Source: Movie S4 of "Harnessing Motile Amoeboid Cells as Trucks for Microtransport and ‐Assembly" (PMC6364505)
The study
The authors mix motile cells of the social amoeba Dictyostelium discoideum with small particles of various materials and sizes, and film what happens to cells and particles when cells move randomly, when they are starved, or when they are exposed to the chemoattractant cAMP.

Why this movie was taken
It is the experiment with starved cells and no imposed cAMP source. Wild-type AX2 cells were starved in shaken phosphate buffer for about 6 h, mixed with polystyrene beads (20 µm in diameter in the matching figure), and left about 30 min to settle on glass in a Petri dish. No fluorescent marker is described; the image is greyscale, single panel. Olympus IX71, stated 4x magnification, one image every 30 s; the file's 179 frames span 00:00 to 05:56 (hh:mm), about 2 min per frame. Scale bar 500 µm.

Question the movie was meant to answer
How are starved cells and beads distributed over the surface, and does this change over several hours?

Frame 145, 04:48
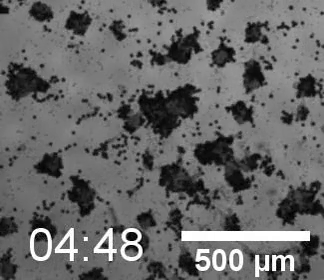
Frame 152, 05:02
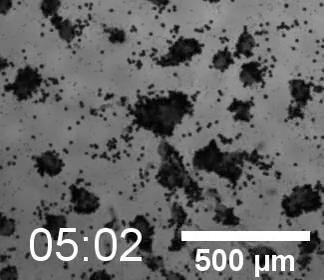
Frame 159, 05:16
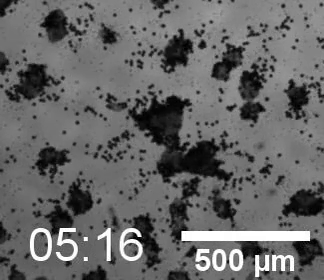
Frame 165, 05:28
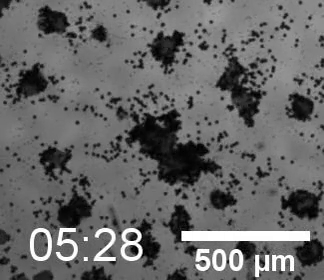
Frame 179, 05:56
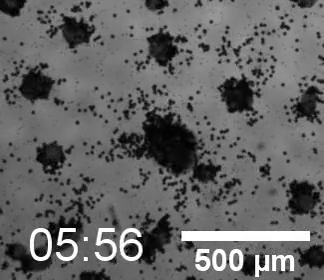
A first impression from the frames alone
Aggregates unmix from their cargo and deposit it as singles and pairs. Seen: after about 05:16 moving and rounding aggregates leave many beads behind, mostly as separate singles, pairs and short chains with gaps between them. The left flank of the central body also loosens into single beads. My earlier count gave about 70% more single or paired dots between 04:48 and 05:56. Inference: beads that fall apart once the cell mass leaves are not strongly stuck to each other, so cells were the glue. Known: cell-cell adhesion rises and substrate adhesion falls during development. If grip on beads follows, the same cells would first collect particles and later expel them, giving collection followed by release without any outside trigger.

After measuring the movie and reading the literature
Late amoeba mounds drop some collected beads
In one movie, starving amoebae first sweep plastic beads into clumps, but after about four and a half hours of filming the number of loose beads stops falling and rises by about 60 percent as the merging, rounding cell masses leave beads behind.

The cause first: nothing here measures how strongly cells hold beads. There are no mutants, no stacks and only one movie of spontaneous aggregation. What can be shown is a change in bead traffic.

Starved Dictyostelium cells gather beads into clumps, which the source paper presents as self-organised assembly. In this movie the gathering does not last. Loose beads outside aggregates average 277 at frames 95-99, 207 at 135-145 and 336 at 175-179. The fall and rise appear in 6 of 6 blocks of the field, and the interior rises from 125 to 215, so edge import is not the source. Five settings agree. Bead contrast is steady and common drift negligible.

The beads come partly from aggregates. Up to 52% of new loose positions lie on ground just vacated by one, against 21% by chance, and 15 of 17 interior aggregates leave at least one. Appearance on such ground rises from about 70 to 100-130 per half hour while capture falls from 70-80 to 45-60. Merging bodies can be seen leaving beads and rounding up. Collection still dominates: loose beads go from about 18% to about 30% of the early dots.

Several measurements went against a stronger story. Shedding looked rear-biased (74-77%), but random free ground gives 70-74%, so that claim is withdrawn. Bead polarity in moving aggregates is inconsistent. Pairs and chains are little more common than random placement predicts. The turn comes at about 04:30-04:50, not 05:16, and release occurs earlier too.

Loss of grip during development is possible, but the known 10-fold fall in substrate adhesion takes place in the first 6 h, and these cells had starved about that long beforehand, then collected for another 4.5 h. A simpler account, also inference, is that shrinking footprints strand edge beads and few free cells remain to fetch them. Consistent with that, the share of loose beads moving under 5 µm in 30 min rises from 3-4% to 37%.

Movie S8 shows beads left behind cell clusters, confounded by import. The paper says cells may lose cargo by accident and that binding is reversible, and Figure 1F shows loose beads around a late mound, but it does not plot or discuss the turn. This is a modest, quantified case of known cargo loss; a developmental release switch remains a hypothesis.

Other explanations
1. Developmental loss of grip on beads (first reader). For: wild-type substrate adhesion falls about 10-fold by 6 h of development (PMC4172474). Against: these cells had starved about 6 h before mixing with beads, yet net collection continued about 4.5 h more. A later fall or rising cell-cell cohesion is not excluded. Test needed: cell-bead detachment force over time; cannot be run. 15%.
2. Active sorting or expulsion by tissue surface tension. For: grey bead-free cell bodies with beads outside. Against: beads may never have been inside; no consistent polarity and no rear excess beyond geometry. Test needed: 3D stacks; cannot be run. 10%.
3. Counting artefact (focus, drift, clumps better resolved as the cell carpet clears). Against: steady contrast, five settings, 6 of 6 blocks, visible events. 5%.
4. Flow or jolts, or import at the edge. Against: no common motion; interior rises 125 to 215 while the edge strip rises 82 to 120. 5%.
'Cells are the glue': compatible, since spacing is near random once cells leave, but a slight excess of close neighbours remains and no bead-only control at this density was measured.

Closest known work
Nearest: PMC6364505 (opened, source). Same: amoebae carry beads, and single cells lose them reversibly. Left as new: the measured turn from net collection to net release in aggregating cells. PMC4172474 (opened at matching passages): about 10-fold fall in substrate adhesion by 6 h; single cells on glass, no beads or mounds. PMC9197732 (opened at searched words): adhesion review; no passage on beads or cargo came back. PMC7001941 (search abstract only): aggregates on substrates of different adhesiveness, mammalian cells, no cargo. PMC12118998 (search abstract only): modelled cell sorting in slugs, no inert particles. Seven searches found no report of developing Dictyostelium aggregates turning from net collection to net release; the index covers only open papers.

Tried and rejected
Rear shedding as a biological bias: withdrawn, 76/74/77% against a geometric null of 70/73/74%. Bead-rear polarity: no consistent sign. Late onset at 05:16: rejected, the turn is at about 04:30-04:50. Edge import: does not explain the interior rise. Pairs and chains as a signature: only slightly above random. Registration on a fixed scratch failed at frame 125, so common bead motion was used. Comparison with total covered area replaced by a free-area null. The first counting script gave no output and was rewritten.

